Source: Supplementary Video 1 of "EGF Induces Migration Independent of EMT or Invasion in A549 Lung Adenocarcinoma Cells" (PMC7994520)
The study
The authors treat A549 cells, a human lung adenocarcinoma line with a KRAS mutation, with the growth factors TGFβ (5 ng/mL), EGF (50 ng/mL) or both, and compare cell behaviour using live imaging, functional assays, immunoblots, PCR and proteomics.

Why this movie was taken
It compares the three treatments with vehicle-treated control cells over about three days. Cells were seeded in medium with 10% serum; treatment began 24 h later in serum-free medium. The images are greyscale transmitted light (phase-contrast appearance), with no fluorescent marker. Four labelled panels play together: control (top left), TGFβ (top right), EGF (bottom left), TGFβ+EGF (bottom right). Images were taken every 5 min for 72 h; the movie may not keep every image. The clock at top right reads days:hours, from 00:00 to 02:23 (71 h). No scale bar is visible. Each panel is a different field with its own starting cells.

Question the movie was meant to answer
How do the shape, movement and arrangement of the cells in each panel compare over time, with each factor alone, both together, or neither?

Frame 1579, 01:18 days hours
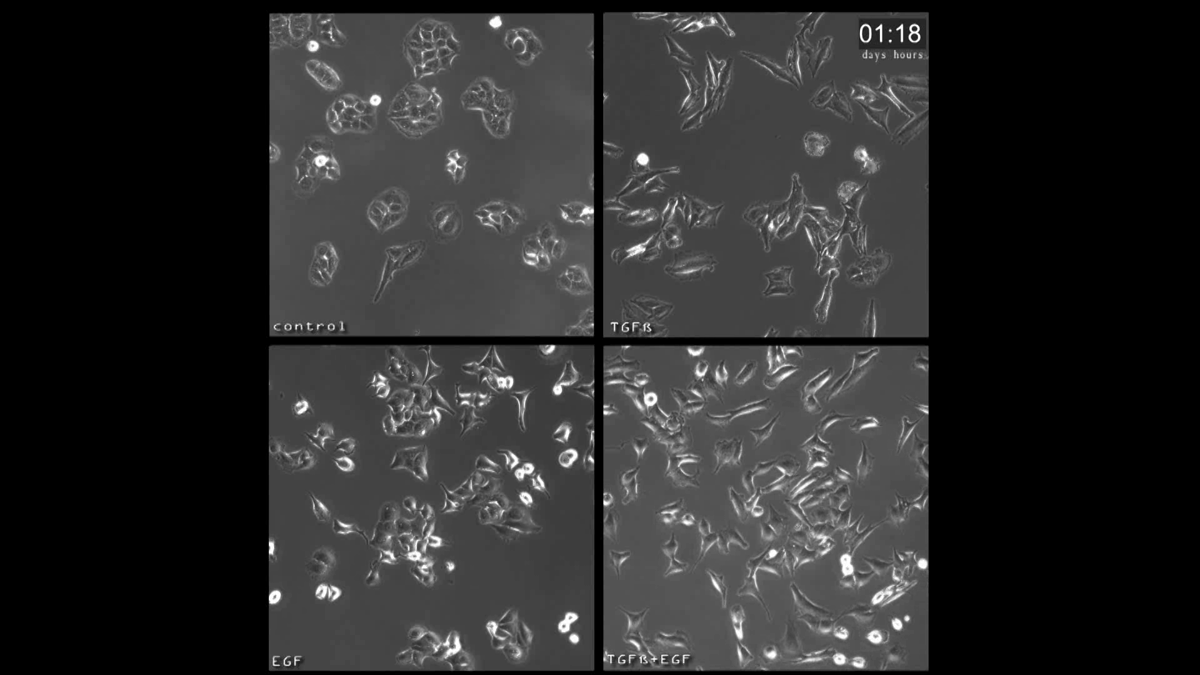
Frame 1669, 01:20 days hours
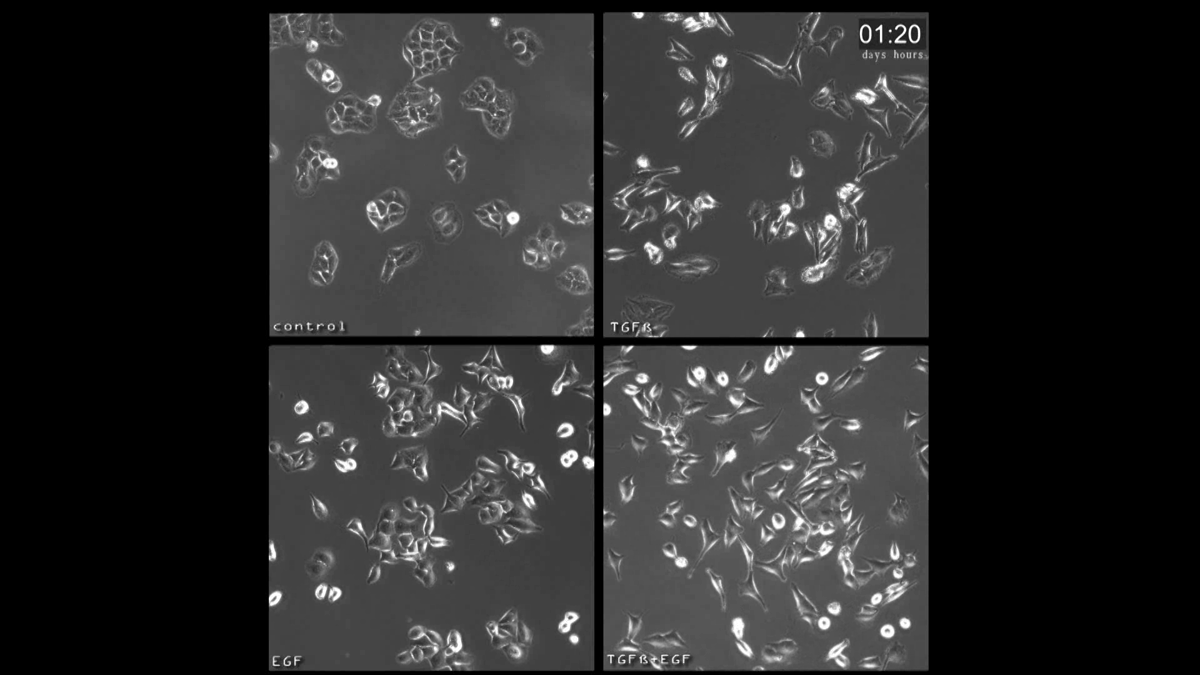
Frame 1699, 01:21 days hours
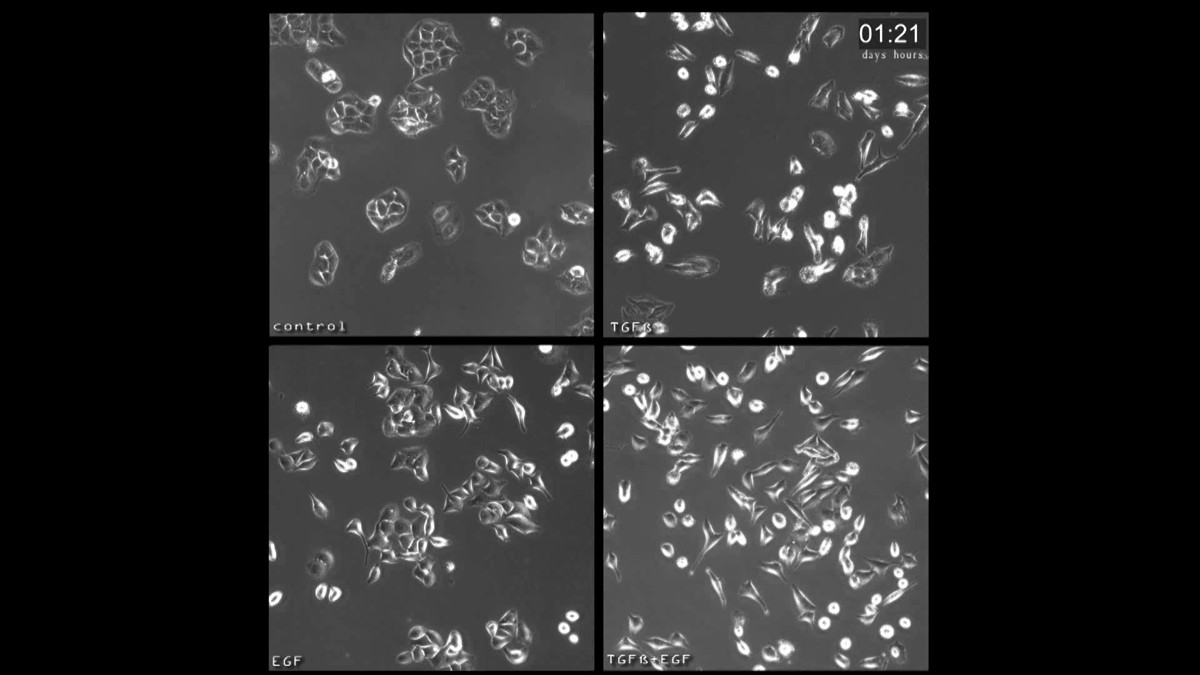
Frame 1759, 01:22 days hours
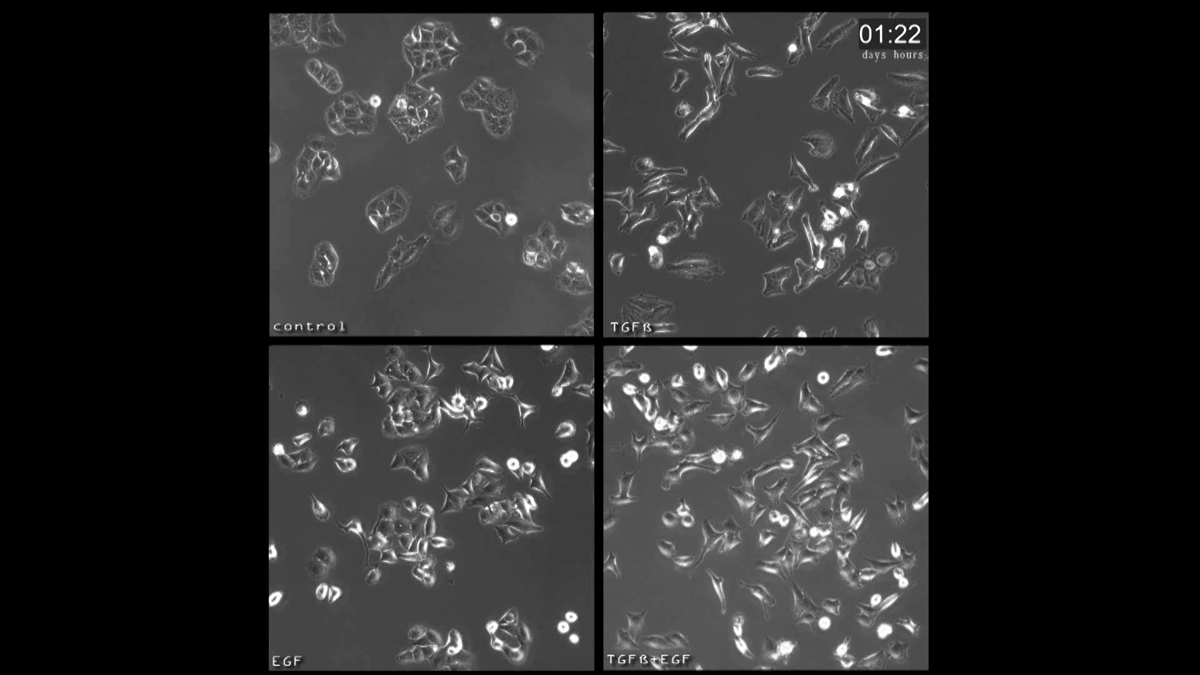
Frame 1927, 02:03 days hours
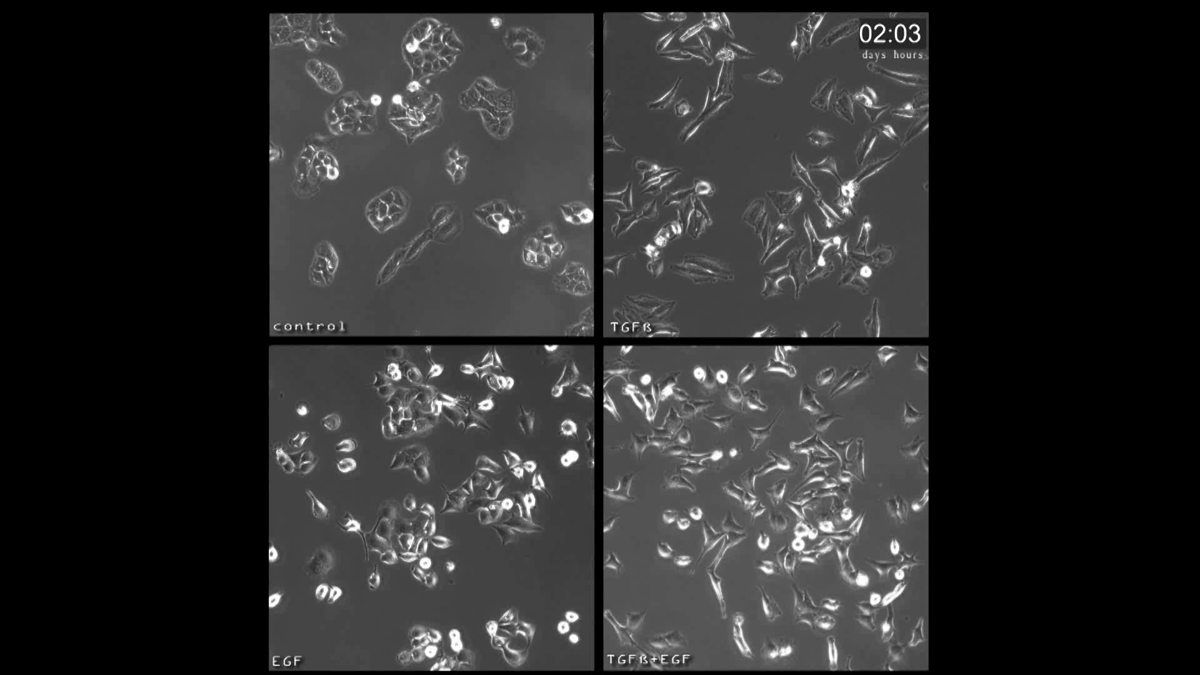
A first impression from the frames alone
A shared, reversible contraction at 43 to 47 h acts as an accidental stress test, and its size depends on treatment. Cells in four separate fields draw up together and relax together, with a peak near 45.5 h. The earlier measurements give a bright, rounded area rising from about 0.7 to 4.7% with TGFβ, 1.7 to 6.3% with both and 3.2 to 4.8% with EGF, while control islands only brighten along their borders. The common timing points to an incubator, medium or imaging disturbance (inference). The graded response is the interesting part: TGFβ-treated cells may carry higher actomyosin tension or weaker matrix anchorage, so a mild insult that cohesive islands tolerate rounds them up. Recovery within about an hour shows the elongated state is remembered and rebuilt without being induced again.

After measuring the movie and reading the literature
A shared disturbance rounded mainly TGFβ-treated lung cancer cells
About 44 hours into the recording something, possibly a cooling fault, disturbed all four dishes at once, and many lung cancer cells given TGFβ balled up while untreated cells in islands mostly did not; most, but not all, spread out again within one to three hours.

What could not be tested comes first. There is one event, one field per treatment, no second movie, no environmental log and no inhibitor during the event. The rounding is confirmed; its cause and mechanism are not.

Between about 43 and 47 hours all four fields meet the same disturbance. Cell-free background dims in 4 of 4 panels from about 43.4 h, rebounds in EGF and jumps in T+E at about 45.3-45.5 h, and settles by 46.7 h. It is the only such joint dip in the movie. Steps exactly 60 frames apart are probably video keyframes, so timing is approximate.

In that window TGFβ-treated cells draw in their tails, separate and become round. Compact bright bodies go from 5 to 29 with TGFβ and 11 to 47 with both factors, against 16 to 25 with EGF and 7 to 7 in control. About 20 TGFβ cells, by eye, did not round, so this is about half the field. Only the two TGFβ-containing panels exceed their own ordinary fluctuation. Focus or lamp changes alone cannot shorten and regrow tails, although one flat cell looked slightly softer early in the event.

I favour an environmental failure that was corrected, with cooling somewhat ahead of CO2 loss. Fig. 6B of the paper shows unusually long mitoses starting at about 43-44 h in control, EGF and T+E, and several deaths at about 44.5-47 h. But TGFβ shows no such long mitosis, EGF has long ones at other times, and Fig. 1C shows no clear step.

Why the TGFβ panels respond most remains open. TGFβ raises contractile signalling in this line, and TGFβ-treated A549 cells detach more readily after a pH rise on chitosan, the nearest known result. Tailed EGF cells mostly shortened without becoming discs (about 8, by eye), which favours a TGFβ effect. Against it, the one elongated pair in control also retracted by about 30%, flat TGFβ cells did not respond, and well-to-well dose is unknown.

Two parts of the first reading fail. Recovery takes one to three hours and is incomplete: 20-48% of the rise persists with TGFβ depending on the measure, and 15-29% with both. Re-elongation is not evidence of memory, since the factors presumably stayed in the medium.

What remains is a caution that measurements at 44-48 h in this recording may be contaminated, and a testable lead: separate cooling and CO2 pulses on control and TGFβ cells matched for shape and contact, with and without ROCK inhibition.

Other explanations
1. CO2 loss with pH rise. For: slow 1-2% dimming would fit phenol red (dye and filter not stated); after pH 6.99 to 7.65, TGFβ-treated A549 cells detach more (about 33 vs 14%) and all conditions turn spherical. Against: there chitosan itself changes charge with pH; long M-phases fit cooling better. 35%.
2. Focus or lamp change alone. For: background changes; one flat cell slightly softer early on. Against: tails shorten and regrow, joined cells separate. <3%.
3. Synchronous mitosis. Against: four fields at once; tens of rounded cells respread singly. <2%.
4. Handling, shaking or addition at 1691-1696 as the cause. Against: rounding already under way at 1646-1671. 5%.
5. Starting shape, isolation or ceiling instead of contractility. For: control elongated pair retracts, flat TGFβ cells do not, many EGF cells already round. Against: TGFβ cells in contact chains round too; tailed EGF cells do not become discs. About 40%.
6. Unequal dose among wells. For: background traces differ in size and form; only the EGF-containing panels brighten. Against: TGFβ had the smallest dimming yet the largest fold response. About 20%.

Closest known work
Nearest, opened (passages): PMC6950328. TGFβ-treated A549 cells on chitosan, 1 h after a pH rise from 6.99 to 7.65, detach at about 33% vs 14% untreated, through β3 integrin. Same: cell line, TGFβ, weaker hold under an environmental shift. Differs: pH-responsive surface, deliberate stimulus, endpoint detachment, and untreated cells also turned spherical.
PMC4495419, opened (passages): TGFβ raises A549 strain energy (0.18 vs 0.10 pJ), RhoA activity and pMLC2; GEF-H1 needed for gel contraction. No transient insult.
PMC10165398, opened (passages): partial adhesion loss makes HeLa cells round through actomyosin; they can respread. No TGFβ.
PMC2705188, abstract only: microtubule loss contracts cells via RhoA.
PMC7994520, source, opened.
LEFT AS NEW: a time course of reversible, mostly TGFβ-panel rounding and re-extension on ordinary culture plastic (surface presumed), from one unplanned event.

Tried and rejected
Matched-footprint comparison: only 2 TGFβ and 4 T+E objects usable at 1611-1701, so no test at equal contact; median area ratio control 0.96, TGFβ 0.81, EGF 1.02, T+E 0.92. Textured area: halos inflate it, and it rose in control and TGFβ instead of falling; replaced by footprint. Background steps as separate physical events: probably keyframes. Shape memory: TGFβ was presumably still in the medium, so re-elongation needs no memory. EGF as a graded responder: its rise is within its own history for compact bodies.

